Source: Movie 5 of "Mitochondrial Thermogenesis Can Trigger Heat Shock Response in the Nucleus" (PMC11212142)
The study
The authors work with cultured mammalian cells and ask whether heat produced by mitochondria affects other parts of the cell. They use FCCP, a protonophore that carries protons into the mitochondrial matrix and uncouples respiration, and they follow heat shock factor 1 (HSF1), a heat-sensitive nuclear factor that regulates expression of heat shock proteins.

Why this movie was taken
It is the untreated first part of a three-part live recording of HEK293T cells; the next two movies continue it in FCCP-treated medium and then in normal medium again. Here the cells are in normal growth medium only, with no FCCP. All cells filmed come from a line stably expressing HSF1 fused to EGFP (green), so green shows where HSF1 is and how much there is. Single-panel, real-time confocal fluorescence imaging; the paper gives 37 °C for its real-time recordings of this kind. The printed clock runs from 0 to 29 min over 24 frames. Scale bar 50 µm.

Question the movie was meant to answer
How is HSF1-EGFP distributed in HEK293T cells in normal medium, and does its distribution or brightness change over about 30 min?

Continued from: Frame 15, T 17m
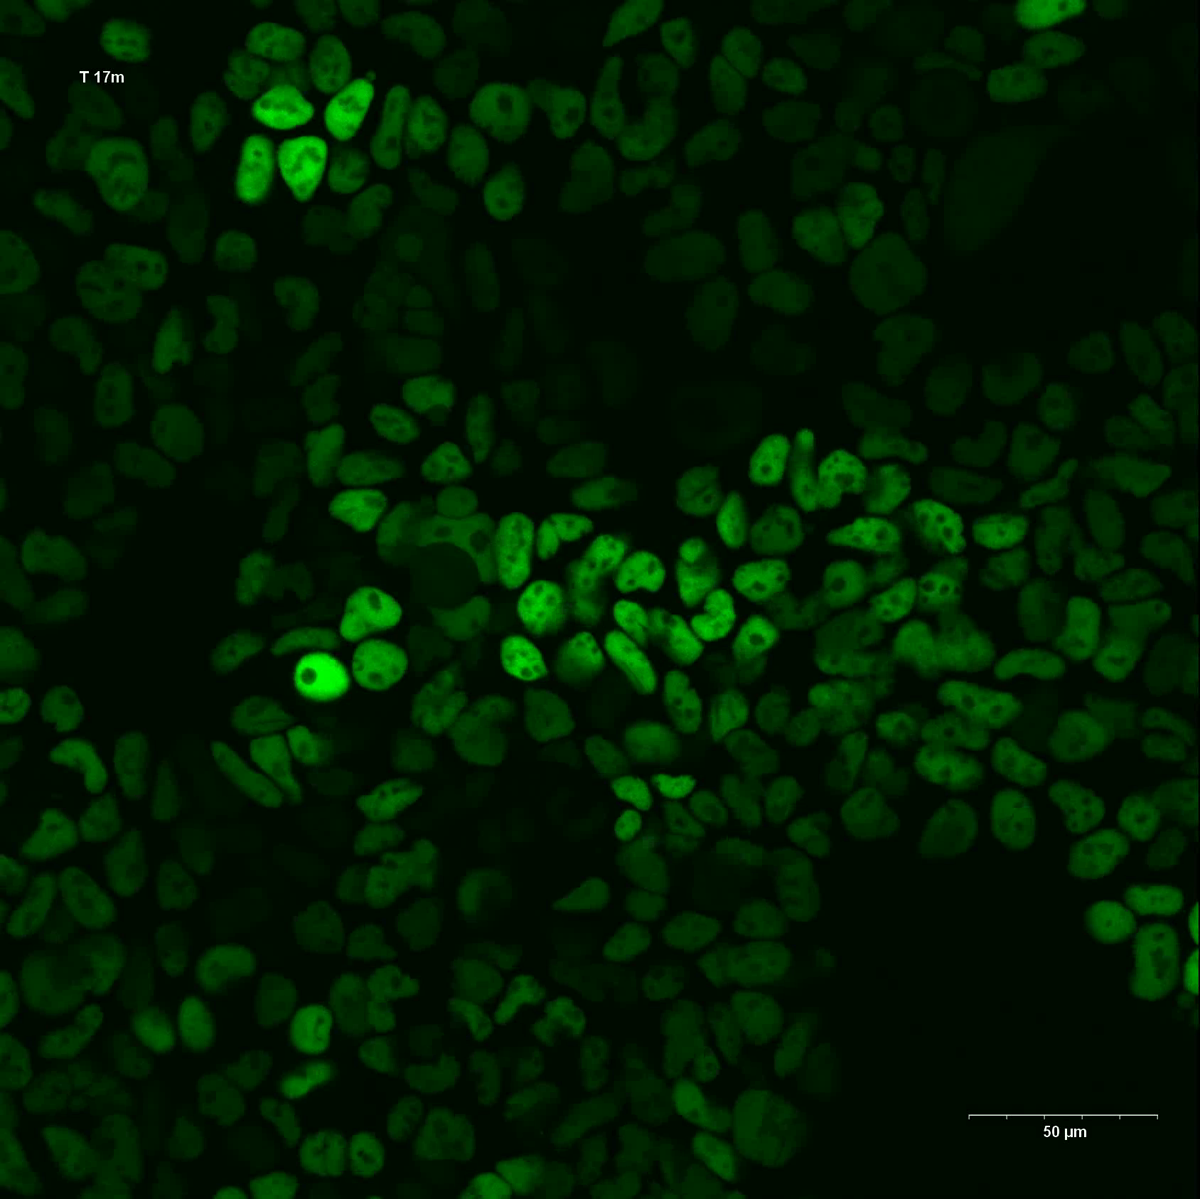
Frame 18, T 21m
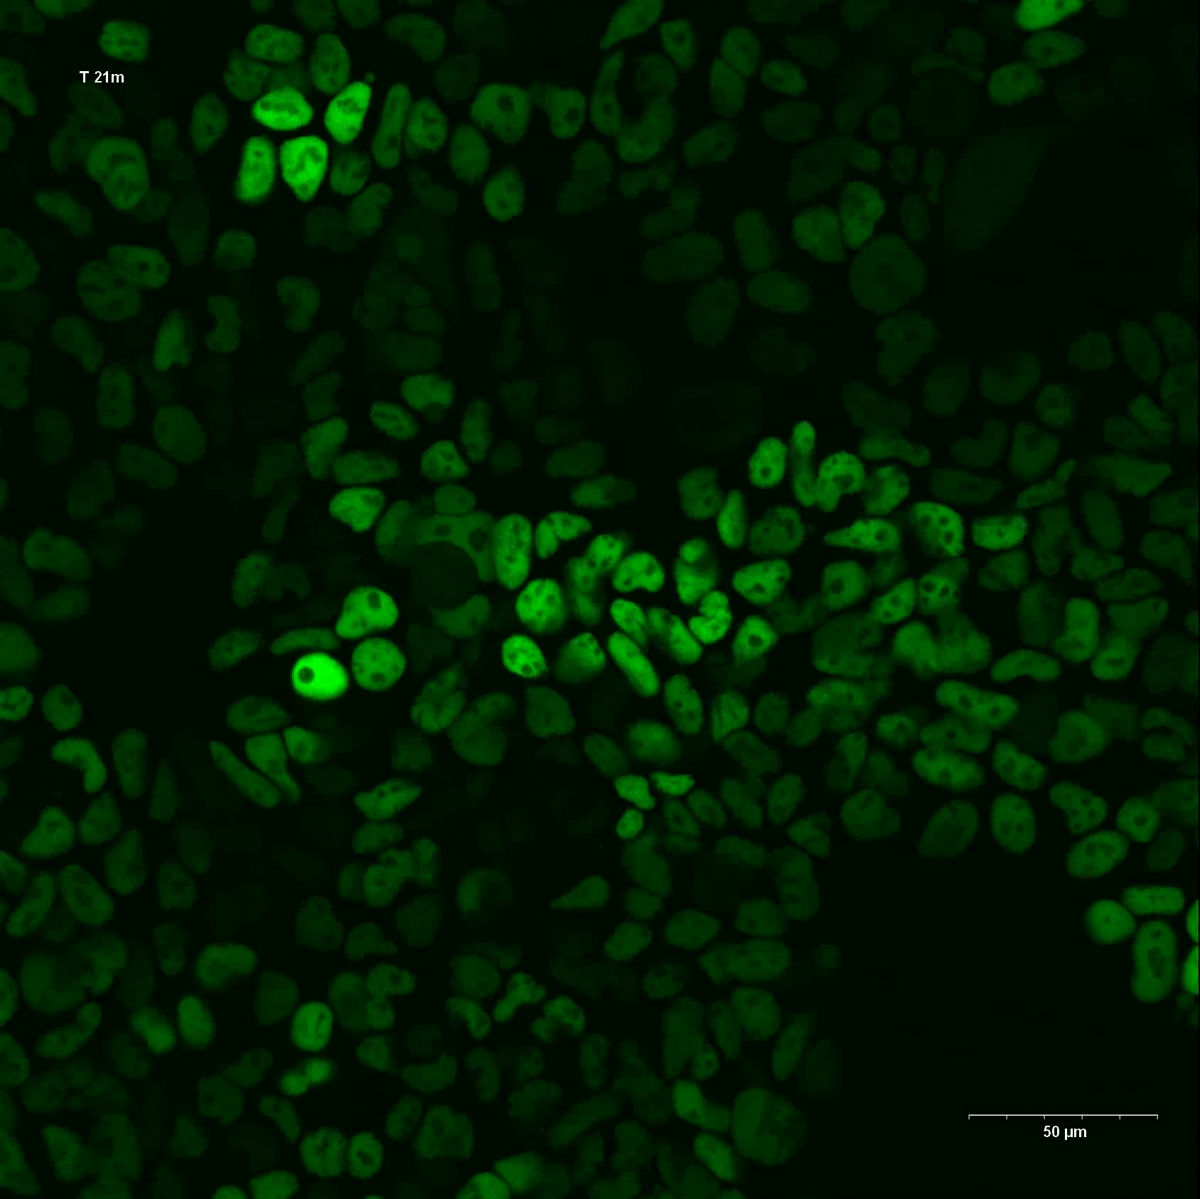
HSF1 stays in its resting distribution through twenty-one minutes. HSF1-EGFP remains diffuse around the nucleoli, with no new foci or cytoplasmic build-up. The untreated cells therefore still show no strong heat-shock-like response. The nuclei are now about a tenth dimmer than at the start, with bleaching and focus the likeliest causes, and dim and bright cells share the loss.

The elongated HSF1-EGFP body in the crowded lower-left region narrows further in the middle and now appears as two small, rounded lobes, still joined. The nucleus may be folding or fragmenting, or two overlapping nuclei may be separating; a late division is also possible, but without a DNA or membrane marker these cannot be told apart. Because its neighbours keep their shapes, this is a single-cell event rather than a culture-wide response.

Along the band's upper edge, the elongated nucleus extends its free tip by about 2 µm while the bright nucleus beside it shifts slightly the other way. Their opposite movement supports local crowding and migration, although tilt could contribute to the apparent lengthening. The earlier fragment-like pieces barely change.

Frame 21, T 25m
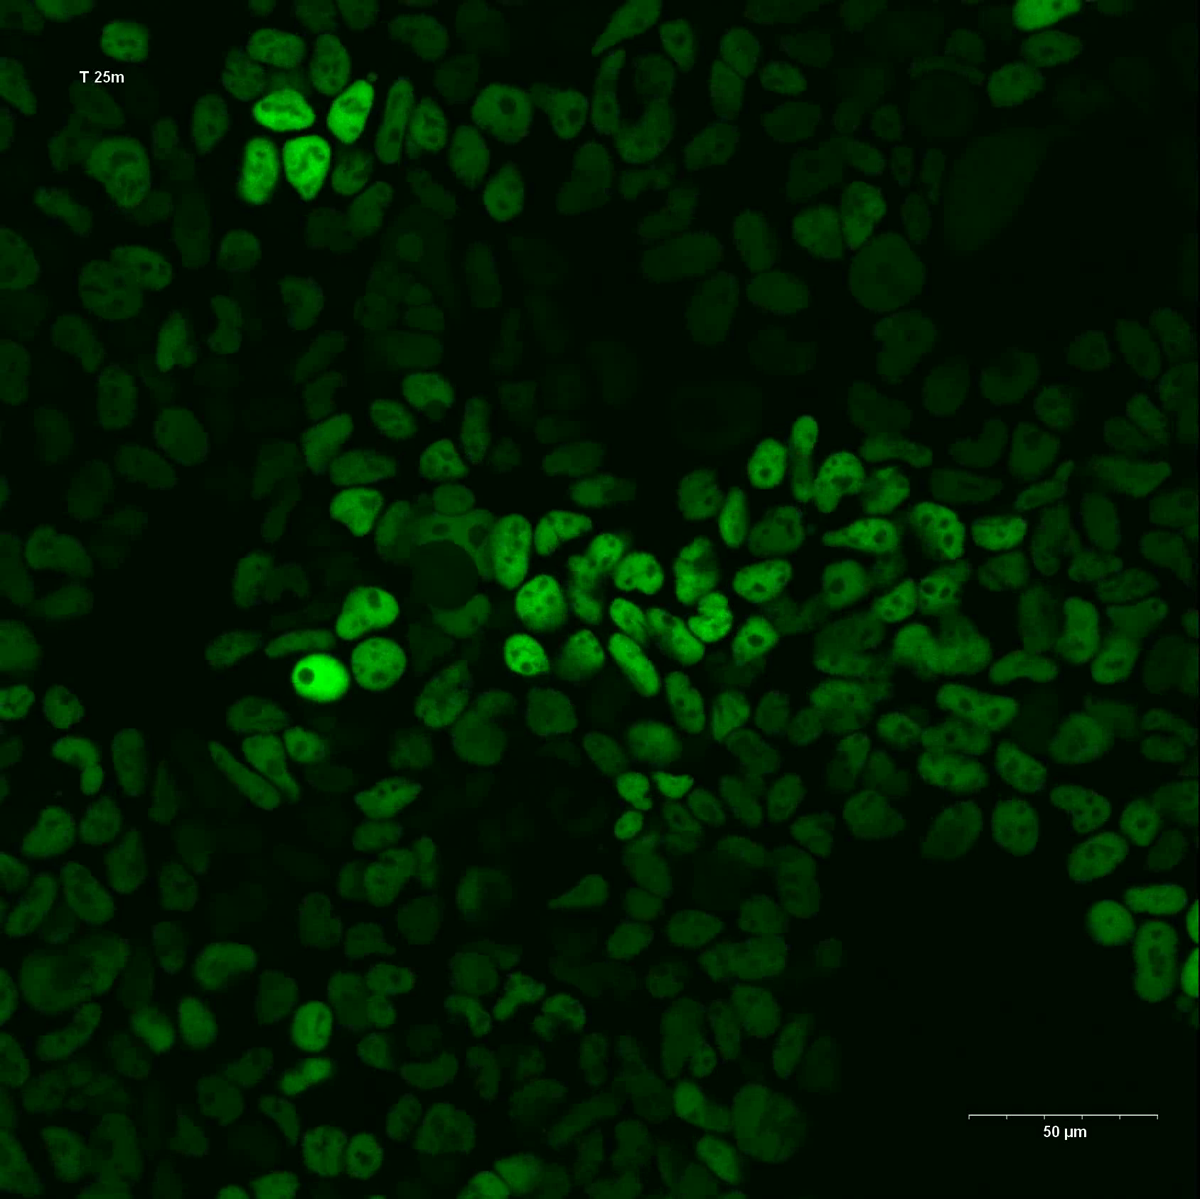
HSF1 stays in its resting distribution through twenty-five minutes. HSF1-EGFP remains diffuse in the nucleoplasm around the nucleoli, with no new foci, so the cells still show no strong heat-shock-like response while mitochondria are presumably coupled. Dimming has become very slow, about 1% over this interval. The layer is also almost still, most nuclei moving about 0.3 µm; that the two slow together suggests settling through the optical section contributed to the early loss, alongside bleaching.

The lower-left body keeps its two lobes and its waist, which is only slightly fuller than before. The lobes neither separate nor move apart, which weakens the idea of a late division or progressing fragmentation; a folded nucleus, or two overlapping nuclei, is more likely.

The elongated nucleus on the band's upper edge advances its free tip by about another 1.5 µm, so local crowding and migration continue there. One of the fragment-like pieces puts out a small knob at its lower end, which could be blebbing or a change of focal level.

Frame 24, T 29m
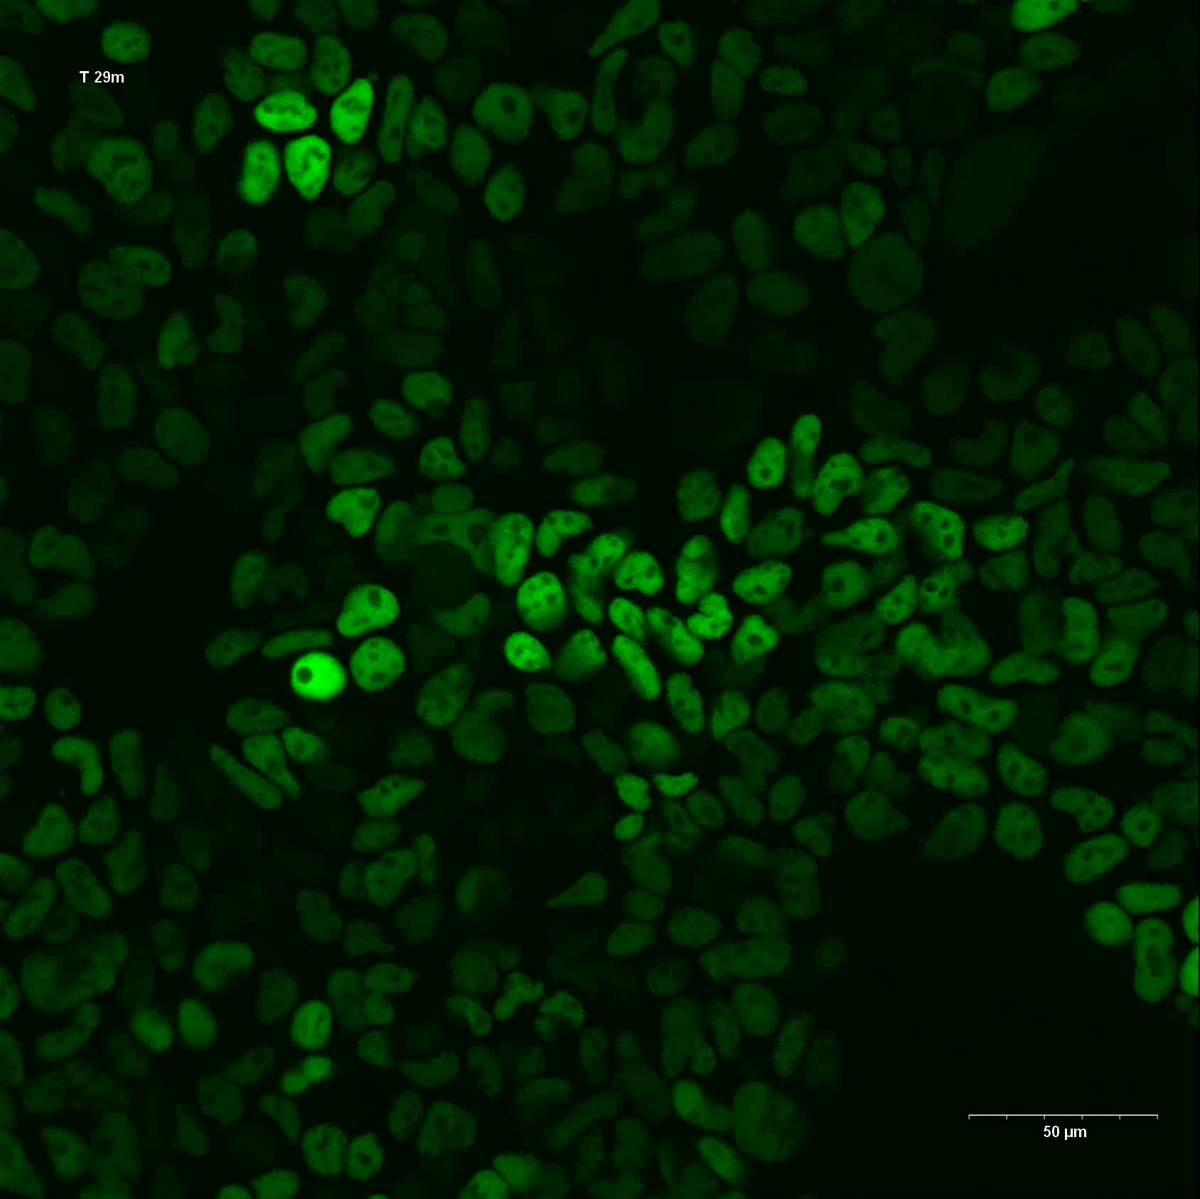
HSF1 ends the untreated half hour in its resting distribution. HSF1-EGFP still fills the nucleoplasm around the nucleoli, with no new foci and no general build-up in the cytoplasm. Nuclei finish roughly 10–15% dimmer than they began, a loss shared by dim and bright cells and nearly halted by now. With mitochondria presumably coupled, the cells show no strong heat-shock-like response. Later gathering of HSF1 into foci would stand out against this baseline, whereas a small change in brightness would have to be separated from the drift; diffuse fluorescence could also still hide weak activation.

In the lower-left region, the two-lobed body is unchanged, with its lobes still joined. Its persistence favours a folded nucleus or two overlapping nuclei over a progressing division.

Little movement remains. The small group beside the lower-right gap shifts about 0.5 µm toward the gap, while the elongated nucleus on the band's upper edge has nearly stopped advancing. The knob on one fragment-like piece has drawn back or left the plane, so it gives no evidence of continuing breakup.

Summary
HSF1 drives heat-shock protein genes. In other work, chaperones restrain it in unstressed cells until misfolded protein draws them away; it then trimerises, binds DNA and, in many human cells, gathers into nuclear stress bodies. In these untreated HEK293T cells, HSF1-EGFP was already nuclear at 0 min, diffuse in the nucleoplasm and weak in the nucleoli. It kept that arrangement at 6, 13, 21 and 29 min, in dim and bright nuclei alike. Nuclei dimmed together by roughly 10–15%, mostly early, which fits bleaching and settling through the optical section. The cells therefore showed no strong heat-shock-like response while their mitochondria, unlabelled here, were presumably coupled.

The cells themselves were less still. About half the tracked nuclei shifted by 2–5 µm in the first six minutes; all moved less afterwards, some in opposing directions. One elongated nucleus on the upper edge of the bright band extended its free tip by about 7 µm between 13 and 29 min. A left-margin nucleus, bent around a dark round body at 0 min, filled out by about 17 min. A lower-left body pinched into two lobes from about 15 min and stayed that way to the end, without separating.

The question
HSF1-EGFP is predominantly nuclear and diffuse, largely excluded from nucleoli, with little visible in the cytoplasm. Its distribution does not change across the population over 29 min, and no foci appear. The same field given FCCP in the next recording forms hundreds of foci within 29 min, beginning at about 8–10 min, so foci would have been visible here. The movie answers the question clearly for distribution at this resolution. Brightness is not perfectly steady: about nine in ten tracked nuclei dim slightly, in equal proportion whether dim or bright. That pattern argues for bleaching or focus, but the movie cannot exclude a small real loss, and the brightest cells are saturated. It cannot show HSF1's oligomeric state or DNA binding.

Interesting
1. Nuclei differ severalfold in HSF1-EGFP, yet even bright ones form no foci here. The fusion can condense, because many of the same cells form foci in FCCP, including bright ones. Chaperone capacity may therefore restrain the extra HSF1 at rest. The pattern is clear, the cause uncertain. Score foci per nucleus against expression level during FCCP or heat, and compare with antibody-stained HSF1 in parental cells.

2. One cell holds a round, dark body about 16 µm wide, with signal-bearing material curved around it from 0 to 29 min. The body is not empty of signal: it is weakly but evenly brighter than the cell-free gaps. That fits a low-expressing cell inside or against another (entosis), although out-of-focus light over a large vacuole is possible. Its persistence is clear, its identity a guess. Membrane, DNA and lysosome dyes with a z-stack would distinguish these.

3. The layer moves most at the start, by about 0.6 µm per frame, and slows to about 0.1 µm per frame by the end; nuclear dimming slows with it. The culture may be settling after handling, alongside local pulling and migration. The slowing is clear, the cause less so. Track nuclei and focus against fiducial beads after longer equilibration, with and without a myosin inhibitor.

